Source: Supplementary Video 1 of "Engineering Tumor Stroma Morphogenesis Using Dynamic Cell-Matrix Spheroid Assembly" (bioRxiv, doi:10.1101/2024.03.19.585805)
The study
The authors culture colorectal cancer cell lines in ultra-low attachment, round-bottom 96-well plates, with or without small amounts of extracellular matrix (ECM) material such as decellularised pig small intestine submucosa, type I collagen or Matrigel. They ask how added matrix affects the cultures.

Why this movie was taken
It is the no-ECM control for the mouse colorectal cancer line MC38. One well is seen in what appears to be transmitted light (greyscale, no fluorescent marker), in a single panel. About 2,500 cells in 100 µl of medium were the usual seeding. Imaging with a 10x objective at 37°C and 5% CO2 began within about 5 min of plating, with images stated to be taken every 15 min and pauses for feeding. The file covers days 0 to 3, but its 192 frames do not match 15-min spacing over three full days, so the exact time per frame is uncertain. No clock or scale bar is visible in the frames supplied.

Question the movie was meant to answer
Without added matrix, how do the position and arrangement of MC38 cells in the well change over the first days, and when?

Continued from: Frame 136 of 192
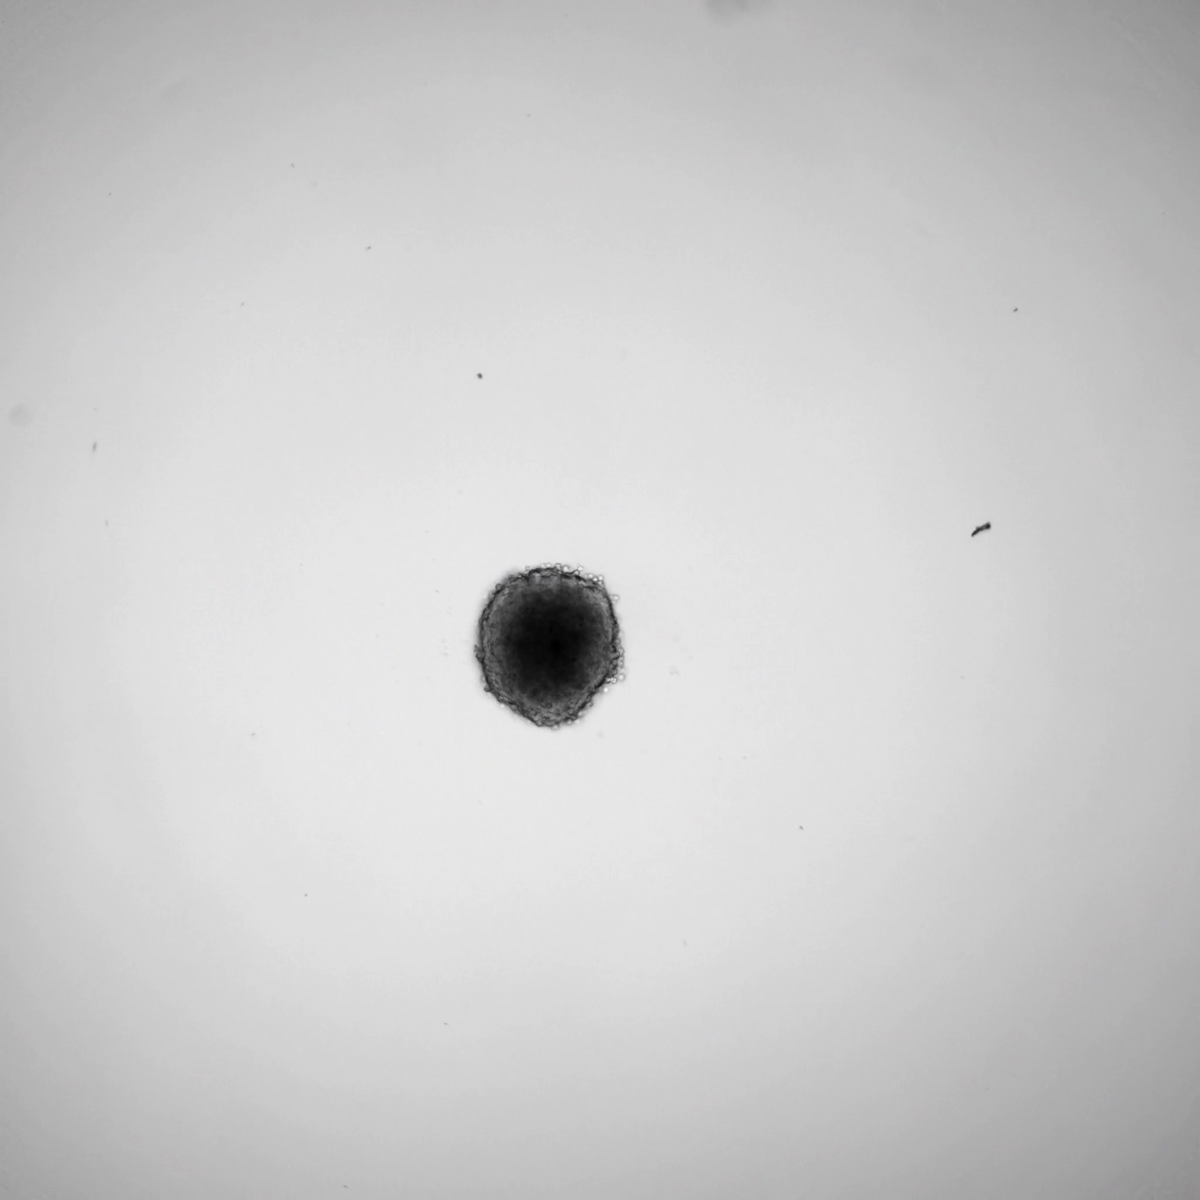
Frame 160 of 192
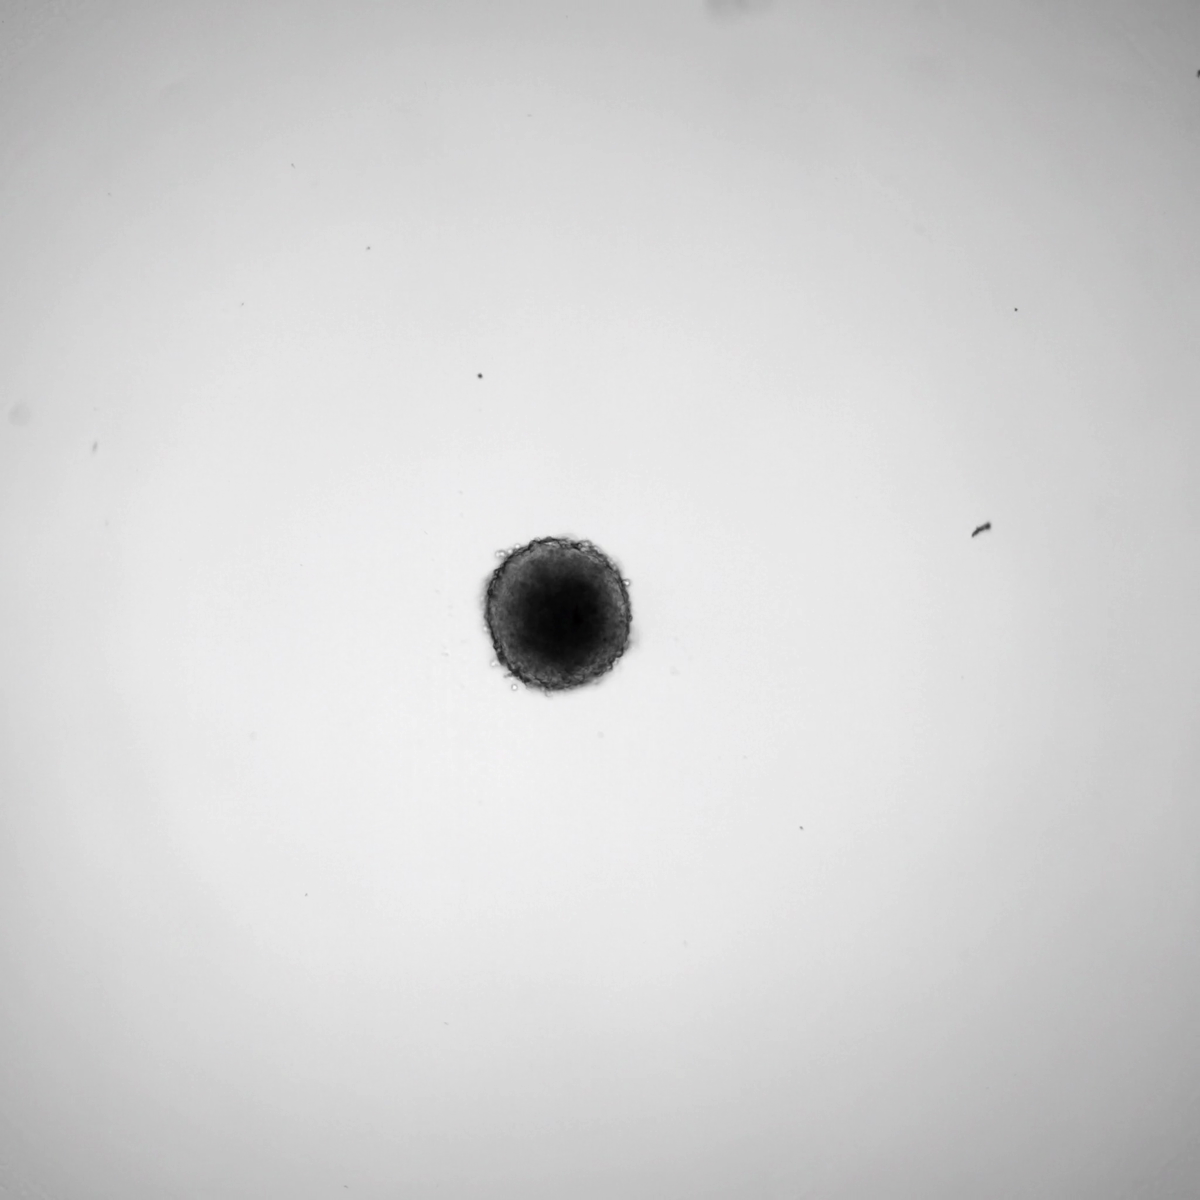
The MC38 spheroid is settling into a nearly circular outline as its tapered end rounds off. That end blunts by frame 140, is largely gone by frames 148–152 and has not returned by frame 160, although the body has kept shifting. The length along the old taper drops by only about 5%, while the width is almost unchanged, so this looks like a slow evening-out of shape. Sustained cortical tension and cells exchanging neighbours could produce it, but a roll that points the long axis toward the viewer would look similar.

The spheroid moves up the well mainly by frame 140, then wavers as one unit, still weakly anchored. There is no clear net growth, so division, if active, is probably balanced by packing or cell loss, or hidden in depth.

The rim is neater, but a few round cells cling to it and one sits just clear of the lower edge at frame 160. Adhesion at the surface therefore remains weaker than in the interior, and that cell may have been shed.

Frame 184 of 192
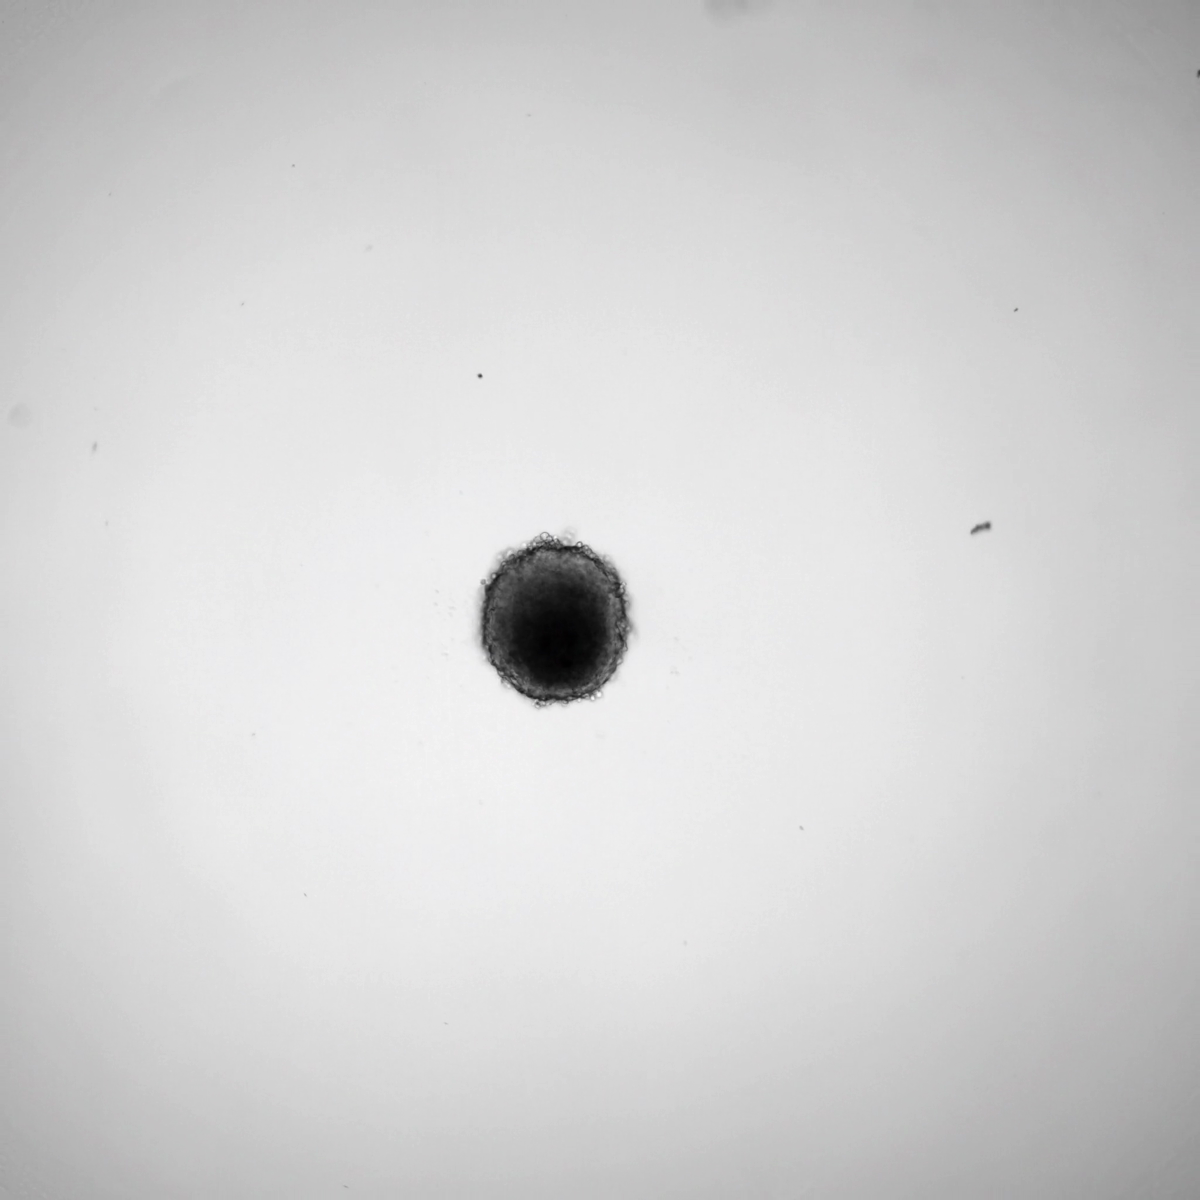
The MC38 spheroid is enlarging again while its surface becomes beaded with loosely held round cells, so the neater rim at frame 160 was not a settled state. The projected area rises by about 8%, fairly steadily from frame 162; the long axis gains about 6% and the short axis about 2%. The dark core also broadens and shifts toward the lower side under similar background light. No free group is seen joining, and a rise spread over some 20 frames suits cell growth and division better than one sudden roll, although an uneven body tipping as it drifts slightly downward would help explain the off-centre core and the lengthening.

Round cells become conspicuous along the upper edge from about frame 176 and persist to frame 184, with others along the lower edge. In spheroids of another carcinoma line, mitoses are spread throughout small bodies and confined to the outer layers of large ones (PMC3598667), so mitotic rounding or newly divided daughters could contribute; extrusion of dying cells, or rolling that brings existing cells into profile, could look the same. The single cell just clear of the edge at frame 160 is no longer distinguishable, so its fate is unknown.

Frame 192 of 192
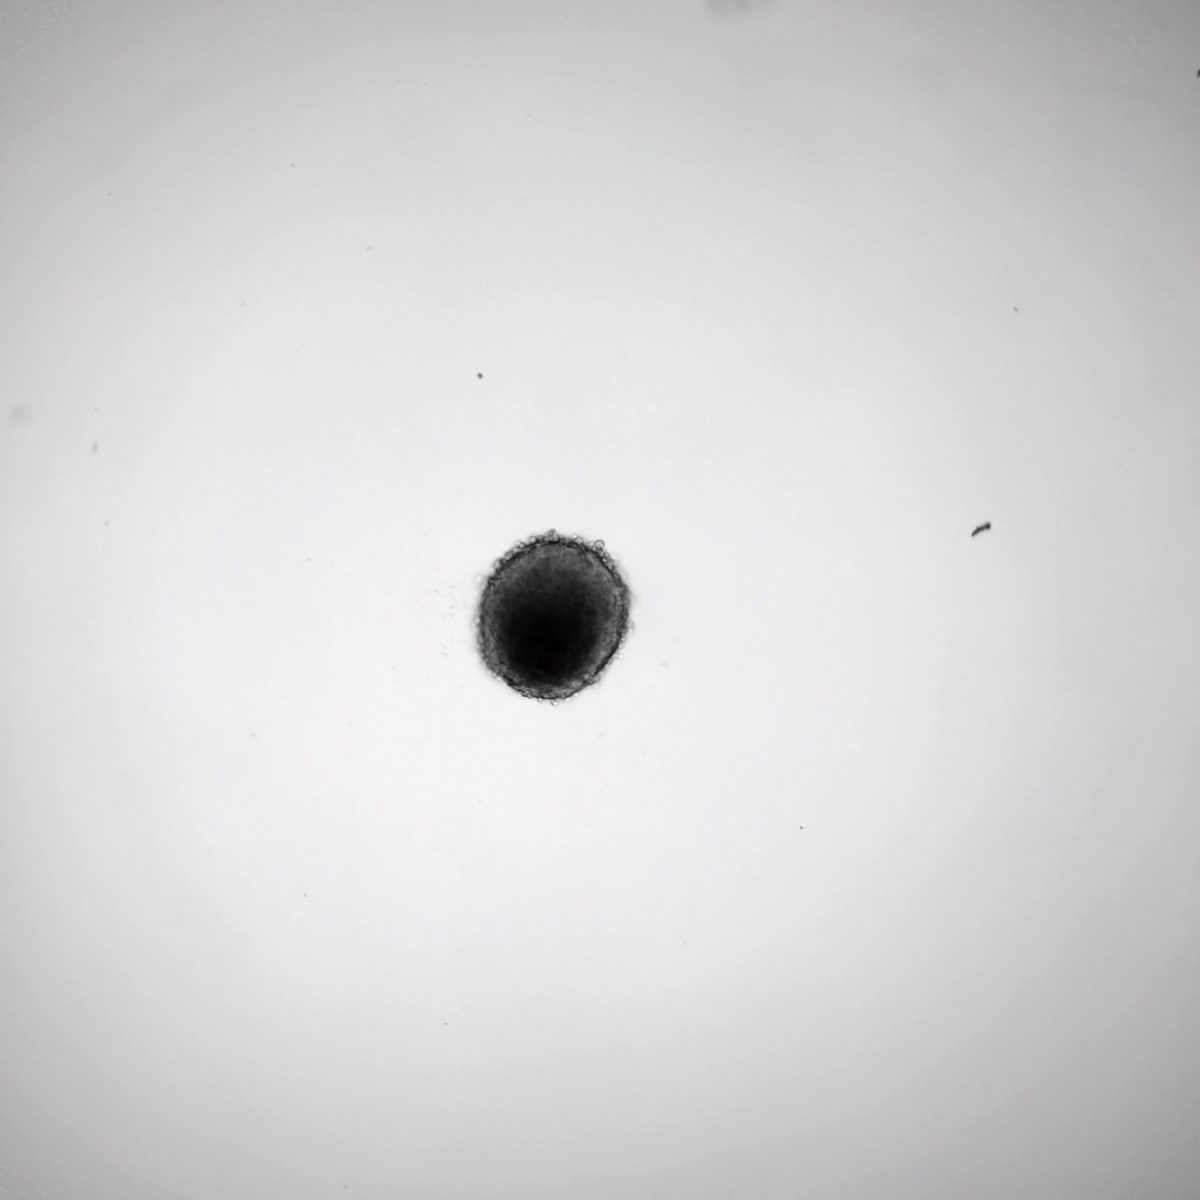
The MC38 spheroid ends the movie as one cohesive body that still rolls freely. Its outline becomes a slightly slanted oval, mostly by frame 189, and its densest region shifts toward the lower flank on the same slant. A shared tilt of outline and core fits an uneven, weakly anchored body tipping better than cells rearranging inside it. The projected area changes by less than 1%, so no growth shows over these few frames.

A small clump stands out on the upper flank from about frame 187 to 191 and is no longer distinct at frame 192. It may have rolled out of profile, been shed or been pulled in. Round cells still bead the rim, so surface adhesion remains weaker than in the interior.

Overall, MC38 cells need no added matrix to assemble: a sheet became a network, then a roughly round spheroid by about frame 86. After that the spheroid turned, smoothed and enlarged, its projected area ending about a fifth greater than at frame 86. Their own adhesion molecules, perhaps with secreted matrix or serum proteins, probably suffice; this movie cannot say which.

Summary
Gravity and the non-adhesive, curved well bring suspended MC38 cells together, then the cells' own adhesion and probably actomyosin tension pull them into one body. Scattered round cells (frame 1) were mostly packed into a sheet by frame 2, complete by frame 4. Gaps opened from frame 7, and by frames 10–13 the sheet was a lacy network, roughly 2–5 h in at 15–22 min per frame. Joints broke and re-formed until about frame 25, then most contacts held, although one corner fanned out at frames 34–38 and edge clusters still came loose. Outlying groups were absorbed at frames 29–32 and the main gap filled by frame 35, leaving a cohesive two-part aggregate at frame 47. Tail and side lobes were drawn in, giving an egg shape at frame 62 and a roughly round spheroid by frame 86 (roughly 21–32 h). Afterwards the spheroid drifted, turned, smoothed and slowly enlarged: its projected area rose by about a fifth between frames 86 and 192. Round cells stayed on its rim. The molecules responsible were not visualised.

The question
Without added matrix, MC38 cells move from a dispersed layer to one cohesive, nearly round spheroid. Gathering is fastest between frames 1 and 2, network formation runs through frames 7–19, and consolidation through frames 29–47. Rounding is slower: the ratio of long to short axis is about 1.24 at frame 62, 1.15 at frame 86, 1.04 at frame 160 and 1.10 at frame 192, partly reflecting which side faces the viewer. From its minimum at about frames 53–60 the outline grows instead of shrinking. The movie answers the question clearly for this well's arrangement and order of events. It answers timing only partly, because frame spacing and pauses are uncertain. Depth is unseen, so true compaction and volume cannot be measured. One control well also cannot show how added matrix changes the process, or how variable it is.

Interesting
First, holes opened in the packed sheet before it rounded, resembling dewetting: cohesion and contraction may have overcome weak adhesion to the well. The companion CT26 well without matrix also passes from sheet to network to spheroid, so this is not peculiar to one well. I am confident of the sequence, less so of the mechanism. Blebbistatin, cadherin blockade or calcium removal, and integrin blockade could separate the contributions.

Second, projected area grew in steps after frame 86: about 8% by frame 100, little more until frame 160, then about 8% by frame 184. The companion CT26 spheroid gained about 40% over frames 86–192, so MC38 growth looks modest. In 4T1 mouse carcinoma cells growth likewise overtakes compaction after about 24 h (PMC6361217). The increase is clear; division is its likely cause, with tipping and flattening able to contribute and packing or cell loss able to hide some. Light-sheet volume measurements, EdU labelling and cell counts could test this.

Third, loosely held round cells persisted around a cohesive interior to frame 192. They could be mitotic, dying or weakly adhesive; rolling also changes which are seen. I am confident they persist as a population, but unsure of their identity. Live H2B imaging, a caspase dye and cadherin staining could distinguish these possibilities.

